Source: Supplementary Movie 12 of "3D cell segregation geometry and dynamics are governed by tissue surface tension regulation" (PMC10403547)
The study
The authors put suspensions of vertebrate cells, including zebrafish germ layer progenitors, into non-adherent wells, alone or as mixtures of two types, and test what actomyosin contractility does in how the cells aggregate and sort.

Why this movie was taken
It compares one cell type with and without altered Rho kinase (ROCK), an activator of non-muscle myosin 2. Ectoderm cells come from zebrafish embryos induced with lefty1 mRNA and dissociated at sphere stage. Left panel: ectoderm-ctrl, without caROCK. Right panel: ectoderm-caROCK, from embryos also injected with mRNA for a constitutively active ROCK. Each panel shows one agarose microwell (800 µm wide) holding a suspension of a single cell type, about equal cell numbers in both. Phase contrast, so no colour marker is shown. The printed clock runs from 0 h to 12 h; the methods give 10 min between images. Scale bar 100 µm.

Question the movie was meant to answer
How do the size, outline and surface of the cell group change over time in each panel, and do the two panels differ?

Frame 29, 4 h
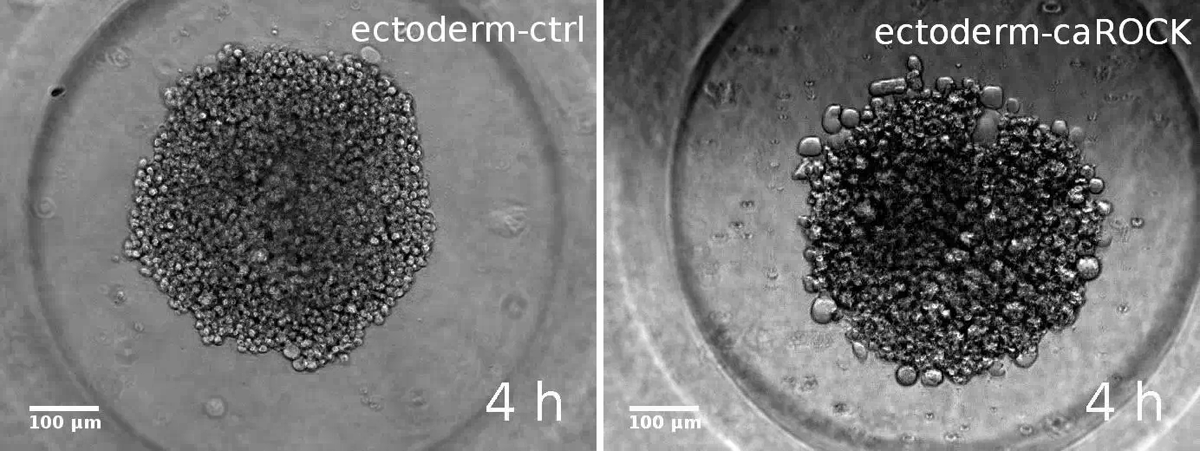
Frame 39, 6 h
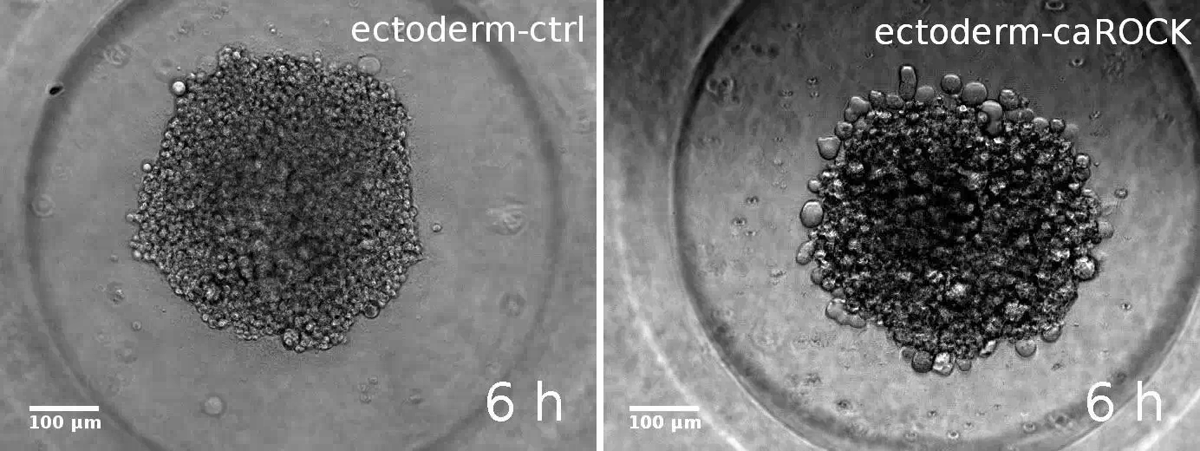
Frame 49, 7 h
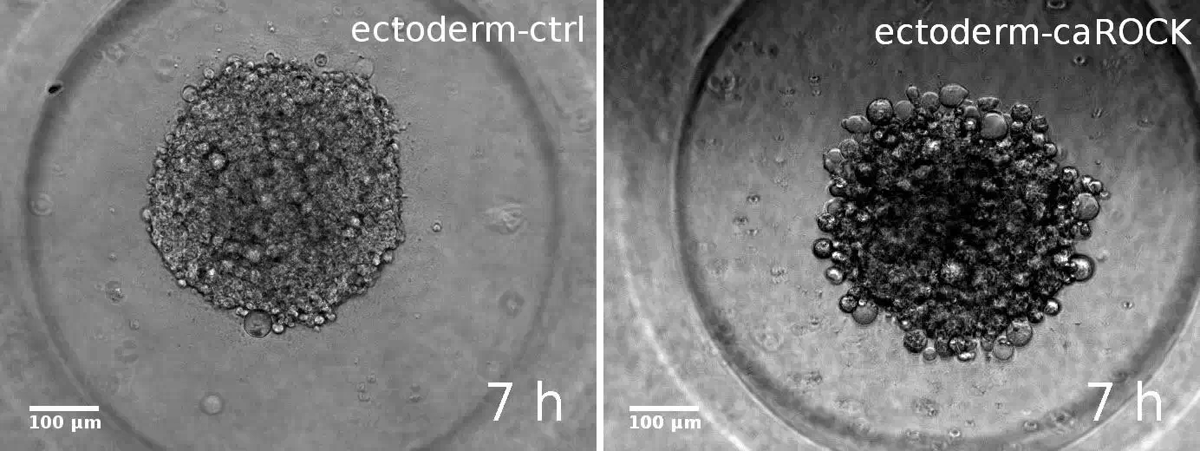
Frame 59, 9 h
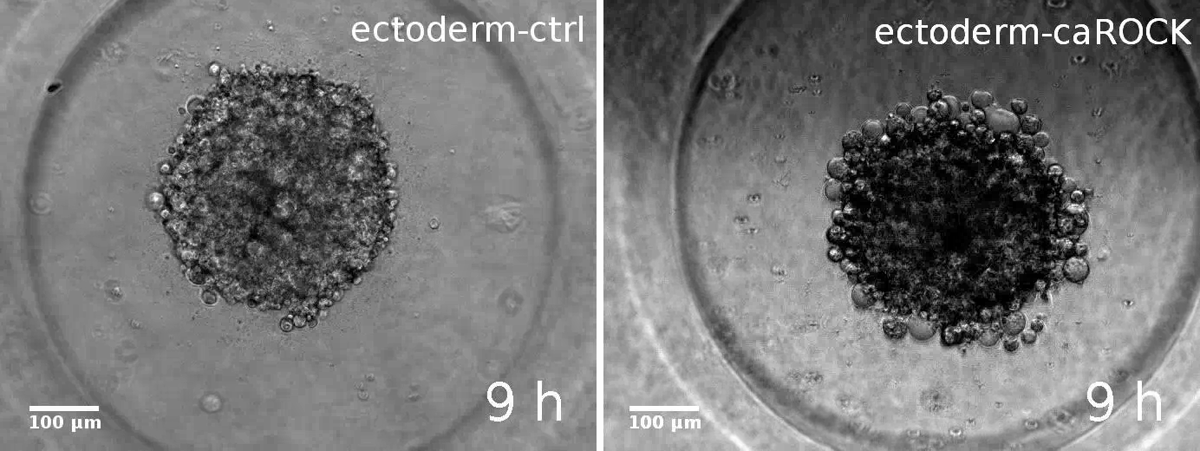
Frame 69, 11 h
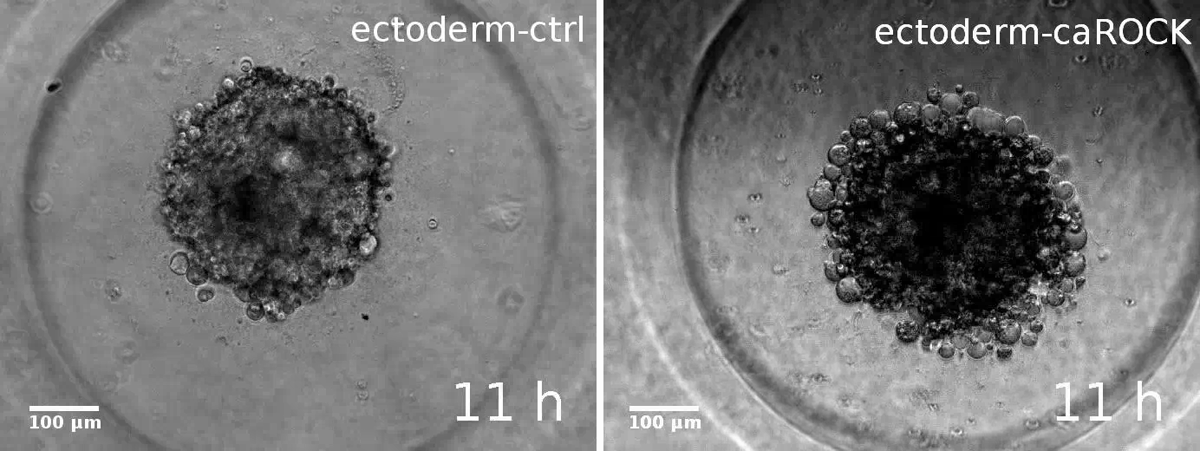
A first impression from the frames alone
A nominally single cell type sorts itself into a cohesive core and an excluded outer collar. Seen: in caROCK, large rounded cells increasingly line the edge while the rest retracts, giving a dark core of about 300 µm inside a beaded collar by 9 h and still at 12 h. The control shows nothing as sharp. Known: injected mRNA is often spread unevenly between blastomeres, and simple tension-based sorting usually places the cells with the higher medium-facing tension inside. Inference: the population may be a mosaic of caROCK doses, with the strongest expressers losing useful contacts and going outside, the reverse of the simple expectation. That would mean contractility helps cohesion only up to a limit. Failed division or damage could also produce the collar.

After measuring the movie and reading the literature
Oversized cells collar a core that still compacts
In one well of fish embryo cells given always-on Rho kinase, most of the group ends as a ball about as wide as the normal one, while roughly a dozen abnormally large bodies come to sit around it as a loose collar; why they are large and outside is untested.

What cannot be decided comes first. This movie has no marker of caROCK dose, nuclei or death, and shows one well per condition. The only available test of whether large caROCK cells lie further out than small ones, in Movie 14, did not support it at late times (frame 118: depth 0.53 for large, 0.45 for small). Nothing here proves a dose mosaic or movement from core to rim.

What is seen is solid. Counting bodies of about 28 µm or more by eye, the caROCK group has about 2 at frame 1, 8 at frame 20 and 13 at frame 58, nearly all at the edge from frame 20; the control has 0, 0 and 1-2. The ring is therefore real, grows with time and begins before the first reader's frame 26. At 3 h the large cells are 29-41 µm while neighbours are 10-14 µm. Two rim bodies could be followed for hours, one for about seven, without a completed division. Large cells change shape, so at least some are alive at first; several become round and granular after about 7 h.

The core is the surprise. With one threshold in both panels it ends at 333 µm in caROCK and 338 µm in control. This is only a late width: cells in the ring have left the core, thickness is unseen, and early core size could not be measured.

I read this as a cohesive majority plus an oversized, poorly attached minority. Failed cleavage is an attractive cause, but only about 2 of 13 were large at the start; swelling, fusion or giant blebs could supply the rest. High Rho/ROCK activity is known to give zebrafish progenitors large stable blebs, and cells with abnormal mitosis can detach. Movie 9 shows that a rough surface can also arise without large cells: with myosin assembly blocked, the surface is evenly rough.

The paper shows the ring in Fig 8b and mentions 'loosely adhering round cells' and berry-like surfaces, attributing them to lower tissue surface tension. Its sorting data, Fig 9 and Supplementary Fig 5, and the red-green ratios in Movies 13 and 14 do fit a general outward shift of caROCK cells. I found no report of cell size, count or core width there or in searches. The nearest outside paper opened is PMC4328143.

Decisive tests: tagged caROCK, DNA content and viability of rim cells, and core and outline measured separately in the authors' 20 wells.

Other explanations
Percentages overlap.
1. Uniform drop in tissue surface tension (the paper's reading). For: lower doublet contact angle on average (n = 170 vs 210), n = 20 perimeters, inverted sorting (Figs 7-9). In Movie 14 the outer/inner green ratio falls 0.61 -> 0.30 while red stays about 0.62, the reverse of Movie 13 (red 0.58 -> 0.20, green about 0.75), so red as a whole does not go inside. Against as the whole story: similar final core width in this well, and roughness carried by large bodies. Whole explanation about 25%; contributor likely.
2. Dying or swelling cells. For: the count of large bodies rises with time; several turn round and granular after about frame 44; control gains 1-2. Against: the followed large cell kept its size and many changed shape actively for hours. Primary cause about 25%; late fate of many likely.
3. Giant stable blebs inflating apparent size. For: hyaline caps on granular bodies at frame 58; high Rho/ROCK and serum produce such cells (PMC4328143). Against: frame-1 and frame-20 bodies look like whole cells. Substantial share about 25%.
4. Batch or enveloping-layer carry-over, incomplete dissociation. Not excluded, about 15%; one well each.
5. Display artefact: rejected for the collar, valid for core darkness.

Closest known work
PMC10403547 (source, opened): same movie; reports round loose surface cells, berry-like surface, inverted sorting. Left as new: large size of the rim bodies, their count over time, and a core ending as wide as control.
PMC4328143 (nearest outside paper, opened, passages): raised contractility (LPA/serum, mosaic caRhoA) turns zebrafish progenitors into stable-bleb cells; caRhoA cells disperse on transplantation. Same: Rho/ROCK-high blastoderm cells change shape and behave apart from neighbours. Differs: no aggregate, no oversized collar in the passages read.
PMC10964716 (opened, passages): mastl mutant zebrafish cells detach during abnormal mitosis. Differs: tailbud in vivo, no ROCK.
PMC4518317, PMC5450835 (abstracts in search results only): blocked RhoA stops cytokinesis in zebrafish, the opposite manipulation; two-tissue sorting by surface tension.

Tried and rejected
Size-versus-depth in Movies 13/14: counts of red bodies >25 µm 9-23 (Movie 14) and 5-27 (Movie 13), so it does not separate them, and late depth runs against size sorting. Protrusion area: caROCK 2.7 -> 4-5%, control 5.0 at frame 1 (text) and 2.3-6.9% later (debris), not usable. Circularity and solidity likewise contaminated. Core measure with panel-specific thresholds replaced by a check. An earlier segmentation returned nothing. Label brightness as dose proxy dropped: 1-2% red clipping, defocus, no dilution in undivided cells, and Methods name EGFP-H2A for caROCK embryos although the movie is red. My first-draft claim that the ring carries much of the perimeter difference was dropped: not measured.

